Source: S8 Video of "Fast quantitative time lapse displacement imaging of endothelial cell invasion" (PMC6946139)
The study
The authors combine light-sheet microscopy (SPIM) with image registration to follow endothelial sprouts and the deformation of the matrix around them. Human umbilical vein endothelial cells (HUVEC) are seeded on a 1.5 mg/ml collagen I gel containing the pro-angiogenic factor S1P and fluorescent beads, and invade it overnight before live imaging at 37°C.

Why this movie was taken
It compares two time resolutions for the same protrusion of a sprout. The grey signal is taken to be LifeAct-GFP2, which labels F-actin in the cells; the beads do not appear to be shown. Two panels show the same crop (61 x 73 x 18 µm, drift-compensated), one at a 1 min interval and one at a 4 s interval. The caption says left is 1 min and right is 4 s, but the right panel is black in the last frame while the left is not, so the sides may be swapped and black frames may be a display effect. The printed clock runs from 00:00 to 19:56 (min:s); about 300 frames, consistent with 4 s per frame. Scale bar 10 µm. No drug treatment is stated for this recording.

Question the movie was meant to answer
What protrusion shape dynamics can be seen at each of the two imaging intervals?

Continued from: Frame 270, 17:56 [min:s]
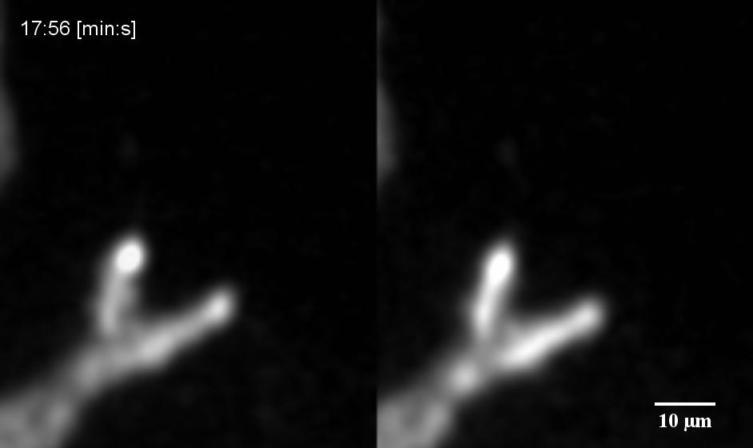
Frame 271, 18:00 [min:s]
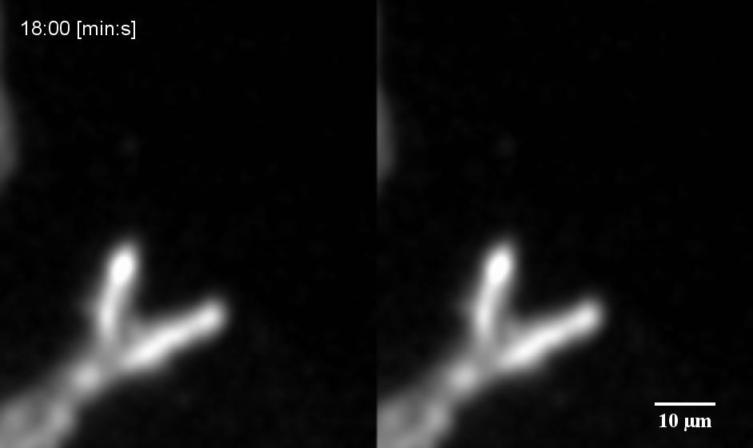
The cell holds both branches steady over these 4 s: in the 4 s series their reach, the dense F-actin behind the longer tip and the mid-shaft enrichment in the shorter branch all stay nearly the same. Even in this retracting state, remodelling builds up over several sampling steps.

The large jump is the 1 min series moving from 17:00 to 18:00. Over that minute the longer tip ends about 1 µm closer to the stalk and the shorter one about 2 µm. The longer branch's round focus becomes elongated and its shaft slimmer and richer in LifeAct, while in the shorter branch the strongest F-actin moves from the tip knob to mid-shaft. This shared outcome fits contraction or bundling along both branches, although disassembly at the tips with new assembly in the shafts would look similar. The coarse series records the shortening and redistribution, but not the earlier compact mid-shaft focus or its rapid spread toward the fork.

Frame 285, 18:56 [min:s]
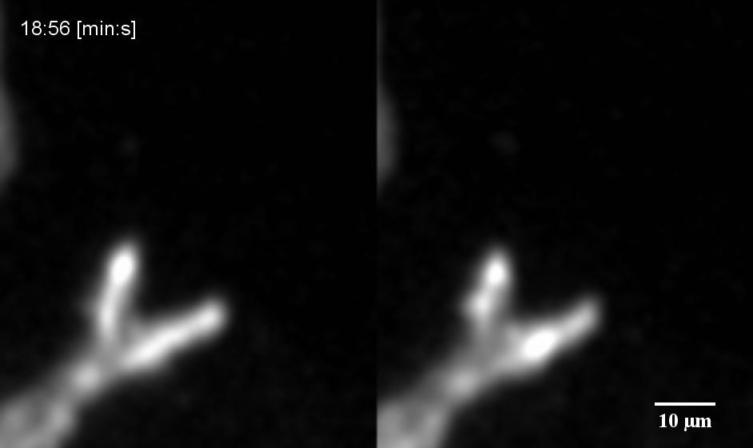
The cell gathers the spread F-actin of the shorter branch back into one compact mid-shaft focus while the branch largely keeps its reach. LifeAct condenses there by 18:20 to 18:28 as the tip knob fades and the end thins, and the focus then persists to 18:56. This repeats the condensation seen at 17:28, favouring recurrent local contraction or assembly over a stable bundle. In the companion recording (S9 Video), beads beside this branch move by less than 0.1 µm over this minute, so the focus adds little pull on the matrix; it may be new or bundled actin, or contraction balanced within the branch.

In the longer branch, the cell loses F-actin along the shaft by 18:28 to 18:36, leaving a smaller focus near the tip. A side bump then fills with LifeAct on the outer edge by 18:48, forming a second focus that lasts to 18:56, probably renewed local assembly at a possible side protrusion. The tip withdraws about 1.5 µm, much as in the previous minute.

The 1 min series still shows 18:00, before either focus formed.

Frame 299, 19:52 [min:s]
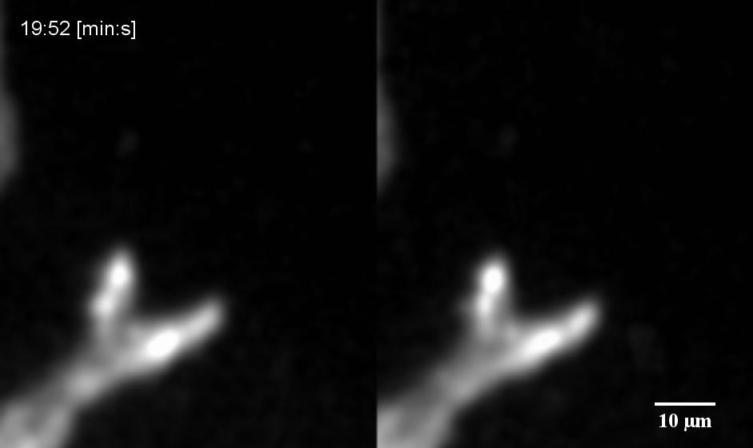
The cell briefly probes sideways from the tip of the longer branch, then draws that end back into a compact F-actin knob. A faint outward projection appears beside the tip at 19:04, and the end is flared and two-cornered by 19:16. It becomes blunt by 19:24 and round by 19:32, ending about 1 µm further back. Short-lived polymerization at the tip's side probably made the flare, and contraction or disassembly removed it, as with earlier failed probes. The second focus on the outer edge weakens into the shaft, so the side protrusion considered at 18:56 did not develop.

In the shorter branch, the compact mid-shaft focus stretches into a streak by 19:24, with LifeAct reaching further toward the tip by 19:52, while reach stays the same. This repeated condensing and spreading fits pulsed assembly or contraction, but cannot separate them. The patch in the stalk also evens out.

The 1 min series, still showing 19:00, catches both foci but misses the tip flare entirely.

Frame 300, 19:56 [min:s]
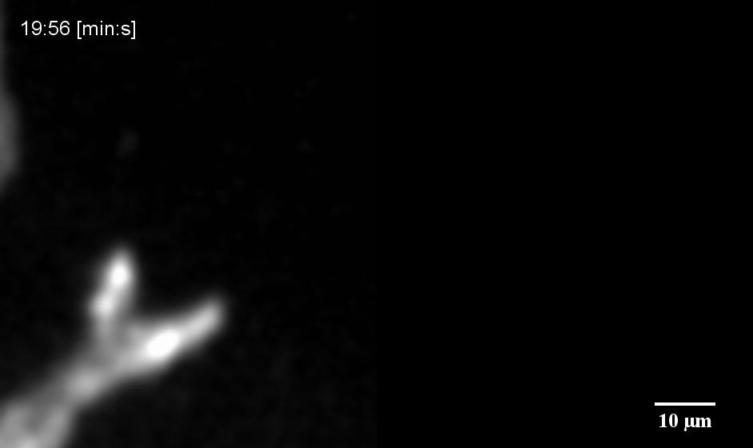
The movie gives no evidence of what the cell did in these last 4 s. The 4 s series goes entirely black, losing the sprout, the neighbouring cell at the edge and the background together, so this is most likely the series running out of images rather than actin loss, bleaching or cell death. The 1 min series still holds the 19:00 state, so its unchanged focus does not show that the cell paused.

The last observed state remains 19:52: the cell had a compact F-actin knob near the end of the longer branch and a streak in the shorter one, both branches being shorter than at the start. Across the recording, the cell repeatedly probed and withdrew within tens of seconds, then shortened both branches over minutes. The 1 min series records that net retraction but misses many of the short-lived protrusions and actin pulses. Whether the branches would later regrow is unknown.

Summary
An endothelial cell explores collagen with two actin-rich branches. In such cells, polymerization generally pushes tips out, adhesion holds them and actomyosin pulls them back. Only F-actin, reported by LifeAct, is seen here.

The cell first advanced slowly while testing new directions: the longer branch gained about 4 µm by 08:08 and the shorter one roughly 6 µm by 09:40. The shorter branch turned one corner outward at 03:00 to 04:00 and revived its stalled shoulder as a second prong by 09:08, which grew further by 11:48 while the older tip shrank. The longer branch grew a thin side process by 05:00, which thinned to a trace by about 05:40. F-actin foci dispersed and re-formed, as at 10:16 and 11:56.

Retraction then dominated. F-actin compacted near the longer branch's end by 13:28, before that end pulled in quickly at 13:48 to 14:16 and left a faint residue behind. By 19:00 that tip lay roughly 16 µm back and the shorter one about 6 µm back from their starting positions. Side probes continued but failed (14:08, 15:56, 19:16). Contraction probably drove the shortening: in the companion recording of this sprout (S9 Video), beads around the branches move 1 to 2 µm toward the cell body between about 13:00 and 18:00. Disassembly or lost adhesion at the tips could contribute.

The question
For this one protrusion, the movie answers clearly; how general the result is remains unknown. The 1 min series (left) shows net outcomes: the slow advance, the side process at 05:00, the forked tip at 06:00, and shortening of both branches between 12:00 and 19:00. It can also mislead, holding the brief tip spike of 08:00 for a minute. The 4 s series (right) adds sequence and brief events: the actin pulse before 01:00, extension preceding actin enrichment (03:28 to 03:52), the fast elongation at 04:20 to 04:32, the rearward-stepping F-actin at 12:24 to 13:44, the side bump at 14:08 to 14:36 and the tip flare at 19:04 to 19:32. Even during the fastest pull-in, at 13:48 to 14:16, the dense tip moved at most about 1 µm per 4 s step, so 4 s appears ample for most changes resolved here. The black 4 s panel at 19:56 holds no information.

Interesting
1. A faint LifeAct-positive spot separates from the longer branch's tip by 14:00 and remains near its former position to 19:52. It is not a bead in the companion recording. It drifts outward by 1 to 2 µm after 18:00, when nearby beads also move outward by about 0.5 µm, so it may be attached to the matrix. The cell probably left behind a membrane or actin fragment, or the end of a thin retraction fibre. Confidence is moderate that it came from the cell, low for what it is. Membrane and integrin labels at higher resolution would test this.

2. New protrusions often began poor in LifeAct and either became enriched later (03:28 to 03:52) or faded (05:00 to 05:40). Enrichment may mark consolidation after exploration, but thin processes also look dim and some enriched buds failed. Confidence is moderate. A volume marker alongside LifeAct, with formin or Arp2/3 inhibition, would separate thickness from assembly.

3. F-actin compaction and the first bodyward movement of the matrix in the companion recording (by 13:44) both preceded the fast retraction, and both branches then shortened. In HUVEC-derived cells on flat substrates, Rho activity is pulsatile and rises before retraction, with myosin II accumulating later (PMC11378911). A similar cell-wide rise in contractility could coordinate the branches here. Confidence is moderate for the order and for pulling, low for the signal. Imaging Rho activity and myosin II with bead displacement, with and without ROCK inhibition, would test it.

